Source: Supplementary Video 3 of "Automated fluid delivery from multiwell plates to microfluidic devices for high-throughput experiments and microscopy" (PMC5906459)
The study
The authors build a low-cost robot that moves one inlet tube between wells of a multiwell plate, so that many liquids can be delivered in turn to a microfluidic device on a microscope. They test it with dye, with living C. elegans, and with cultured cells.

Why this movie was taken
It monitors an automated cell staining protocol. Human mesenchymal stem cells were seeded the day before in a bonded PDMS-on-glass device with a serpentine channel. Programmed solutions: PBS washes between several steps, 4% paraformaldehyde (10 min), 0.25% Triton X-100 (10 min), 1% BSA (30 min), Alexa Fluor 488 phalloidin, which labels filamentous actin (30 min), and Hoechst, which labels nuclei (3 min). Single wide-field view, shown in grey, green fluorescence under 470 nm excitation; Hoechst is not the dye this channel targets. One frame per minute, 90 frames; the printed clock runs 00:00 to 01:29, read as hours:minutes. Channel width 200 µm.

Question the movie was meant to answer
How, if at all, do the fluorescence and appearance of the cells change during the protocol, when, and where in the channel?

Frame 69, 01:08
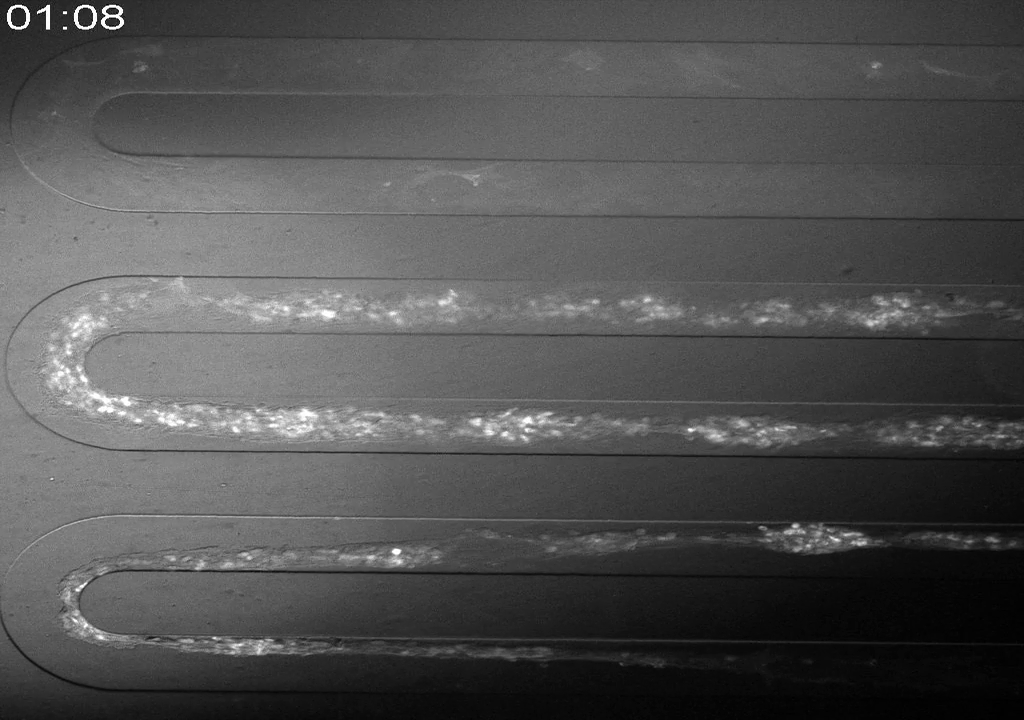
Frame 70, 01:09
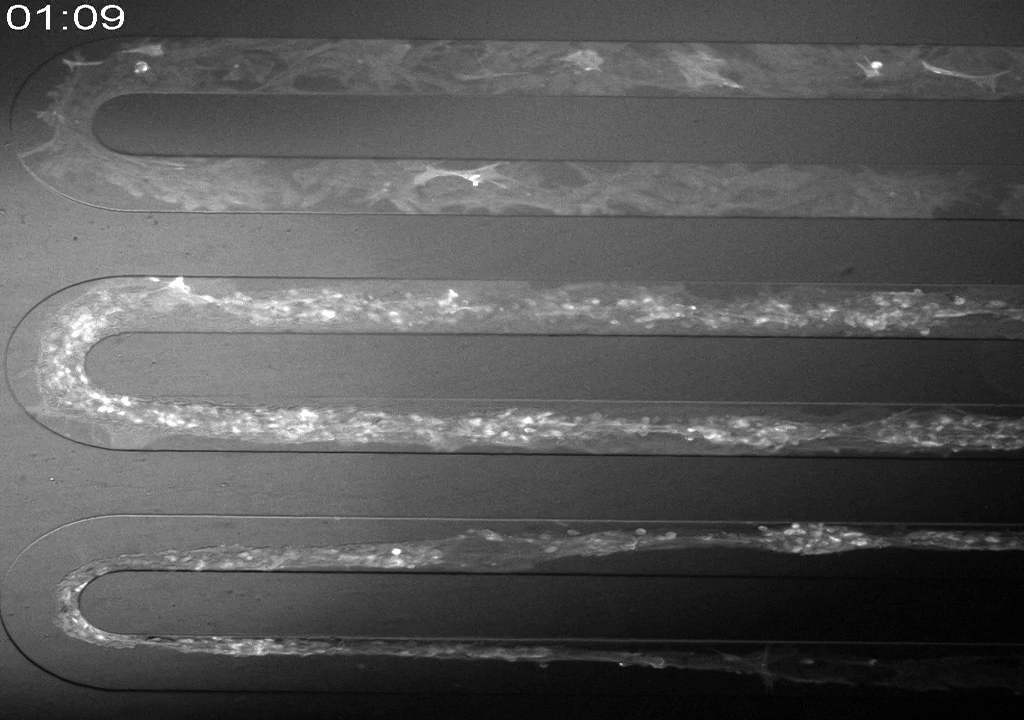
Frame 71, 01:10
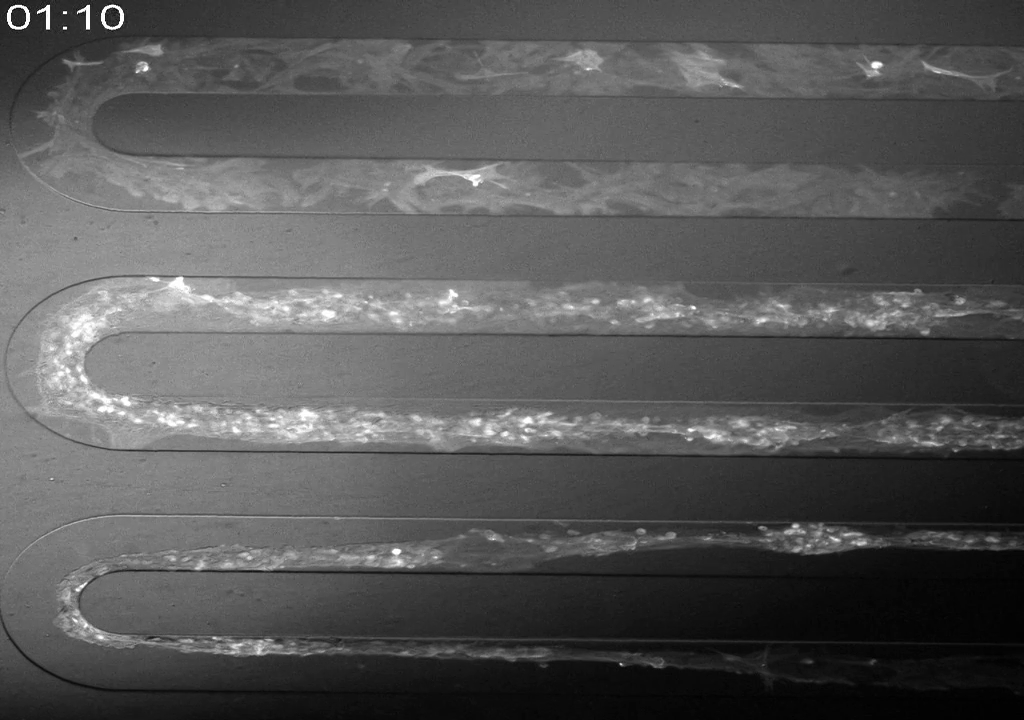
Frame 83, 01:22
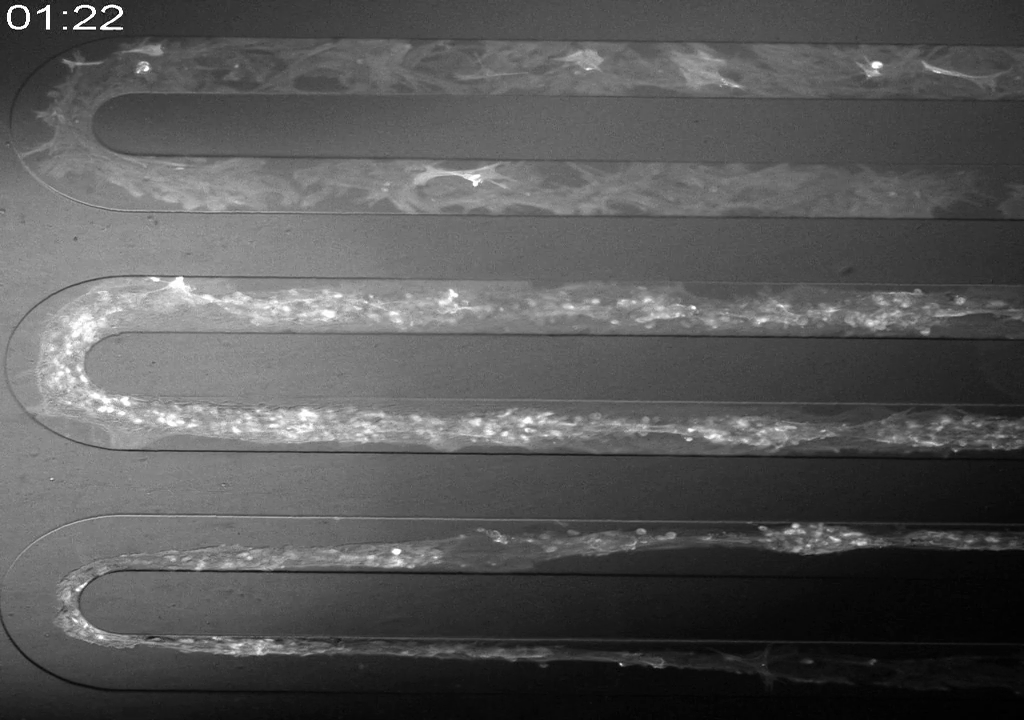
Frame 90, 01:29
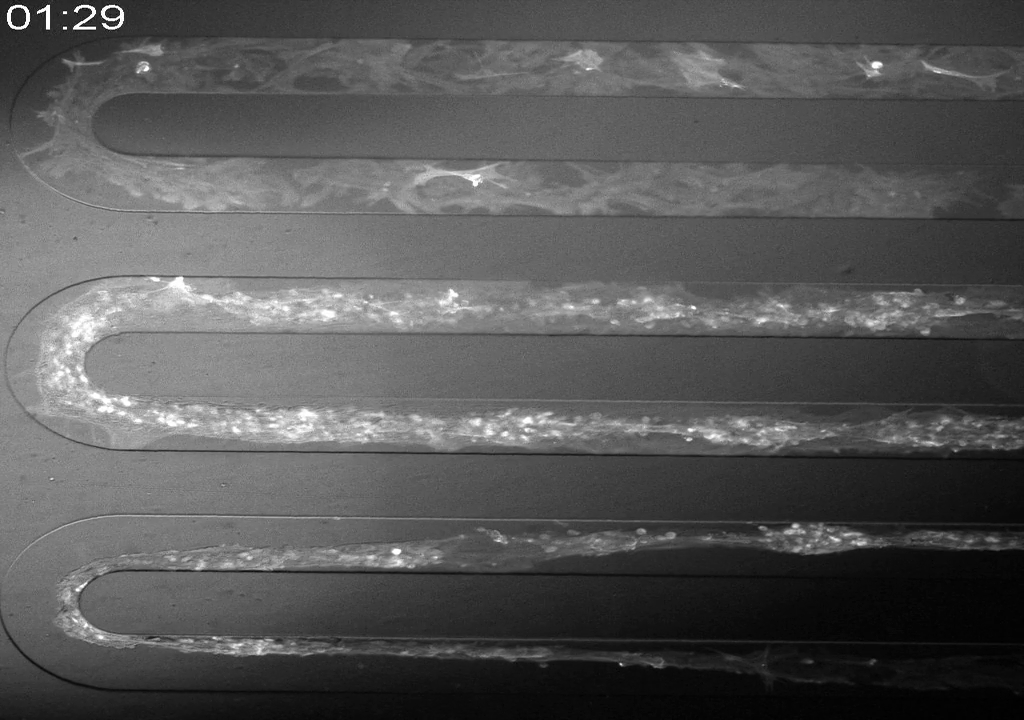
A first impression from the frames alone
Label-bearing compact cells appear to sit on or within a spread layer that never showed the starting label. Seen: before Triton the middle loop looks like a narrow band of bright compact bodies. Phalloidin reveals thin sheets reaching toward the walls around the same bodies, which largely keep their places. Inference: the band may be a multilayered ridge over a carpet of cells with little starting label, so there may be two cell states, or a late-settling or damaged population on top. This weakens the simple view that the whole middle layer has contracted from the walls. Path length alone could also make thick regions brighter.

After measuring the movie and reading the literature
Glowing compact cells beside a nearly dark carpet
In one stem-cell channel, an actin dye revealed thin spread cells with almost none of the green glow seen at the start, which had come from compact bodies, but whether those bodies are separate cells lying on the carpet could not be tested.

The tests that would decide the interpretation cannot be run here: there is no depth, no viability dye, no nuclear image of this field, and the starting green signal is unidentified. What follows is therefore firm on where the signals are and weak on why.

The pixels support the reader. In the middle loop, actin without starting label fills at least a tenth of the channel width in 45 of 46 blocks along its two arms, whichever label threshold is used the sheet remains, and PDMS gives essentially no false positives. More than 15 µm from label, the sheet gained 14-18 grey levels of actin and shows no Triton-released label, against 30-35 in labelled pixels. Bodies largely stay: 296 of 330 keep position and pattern through Triton and 260 of 330 through phalloidin. The sheet spans the channel in 21 of 23 upper-arm blocks but only 14 of 23 lower-arm blocks, so "toward the walls" is less complete below.

The upper loop shows most clearly that much of the carpet was dark at the start: all 46 blocks have label-free actin, and about 30% of the actin area lies over 50 µm from label. A faint trace of about 0.5 grey level follows the actin in its upper arm, so "never" is slightly too strong. This is one device; the other two movies contain no cells.

Do the bodies form a separate population on a carpet? Several measurements speak against assuming so. Actin rises with label. In the upper loop 39 of 62 label maxima sit on bright actin, against 28% of the carpet, as the thick centres of attached cells would. In the middle loop all actin is within 50 µm of label, one cell's reach. I withdraw my earlier claim that clumps generally exclude phalloidin: only 2 of 13 label-defined clumps do.

For separate or piled cells: contrast per area is 25- to 60-fold, more than I expect from thickness alone, and Fig. 4f shows a nuclei-dense, actin-poor clump among fibres in an unmatched field. I still favour uneven seeding, a dark carpet with thicker or rounded bright cells, at about 55%.

The result weakens whole-layer contraction in the middle loop's upper arm, not local retraction elsewhere. The paper does not discuss it in the passages read; Figs 4d and 4f contain traces. Its supplement adds only the video legend. The nearest paper opened already links hMSC green autofluorescence to volume and passage. What remains is a modest caution: a mean-intensity staining curve can mix signals from different parts of a culture.

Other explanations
1. Bodies are thick perinuclear parts of the spread cells: about 35% for many bodies. For: 39 of 62 upper-loop maxima on bright actin, ring shapes, no middle-loop actin >50 µm from label, middle-loop maxima 328-341/mm2 similar to my rough eye count of nuclei in Fig. 4g (about 340/mm2, another field). Against: only 57-60 maxima/mm2 in the nearly carpeted upper loop and carpet >100 µm from label.
2. Path length alone: about 30%, overlapping rival 1. For: actin and label rise together; trace label in the sheet. Against: 25- to 60-fold contrast is larger than the roughly 10-fold thickness range I would expect (general knowledge, not measured; display curve unknown).
3. Whole layer contracted from the walls: <10% for the middle loop's upper arm (21 of 23 blocks >=90% covered). Local retraction stays open in 9 of 23 lower-arm blocks and in the lower loop, where 45 of 46 blocks are <90% covered, though sparse seeding would look the same.
4. Artefact (drift, free dye, clipping): <5%. Focus has no direct test.
5. Two biological subpopulations such as senescent versus young: <10%. Senescent MSCs are brighter but flat, unlike these compact bodies.

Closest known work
NEAREST: PMC6376004 (passages opened): hMSC green autofluorescence rises with cell volume and at late passage (P6-P15; cells here P7-P8). Same: brightness differs with volume. Differs: population averages, and bright senescent cells are flat. Left as new: only the in-place picture of phalloidin revealing a label-poor sheet around label-rich bodies in one channel.
PMC5906459 (source, opened): same experiment; Fig. 4f clump among actin.
PMC5003011 (passages opened): hMSCs stained with a similar PFA/BSA/488-phalloidin/Hoechst protocol, and implanted hMSCs loaded with 655-nm quantum dots; shows pre-labelled hMSCs exist, not that these were labelled.
PMC5933002 (passages opened): hMSC spread area on glass falls at high seeding density; no label contrast.
PMC6417192 (passages opened): quantum-dot location in MSCs varies with culture density; different label.
PMC12834999, PMC13733114 (not opened; search result): multilayer MSC sheets.

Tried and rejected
First regions of interest were misplaced and redone from wall positions. Body-versus-ring actin was uninformative on layering: 30.9 vs 28.0 and 20.5 vs 19.1; body exceeded ring in 54% and 45% of middle-loop bodies. Relief before phalloidin gave mixed results. Upper-loop body tracking failed (6 of 62 through phalloidin), so it cannot back the placement claim. General phalloidin exclusion from clumps rejected: 2 of 13. Literature searches for small-round versus flat MSCs and incomplete phalloidin penetration gave no match.

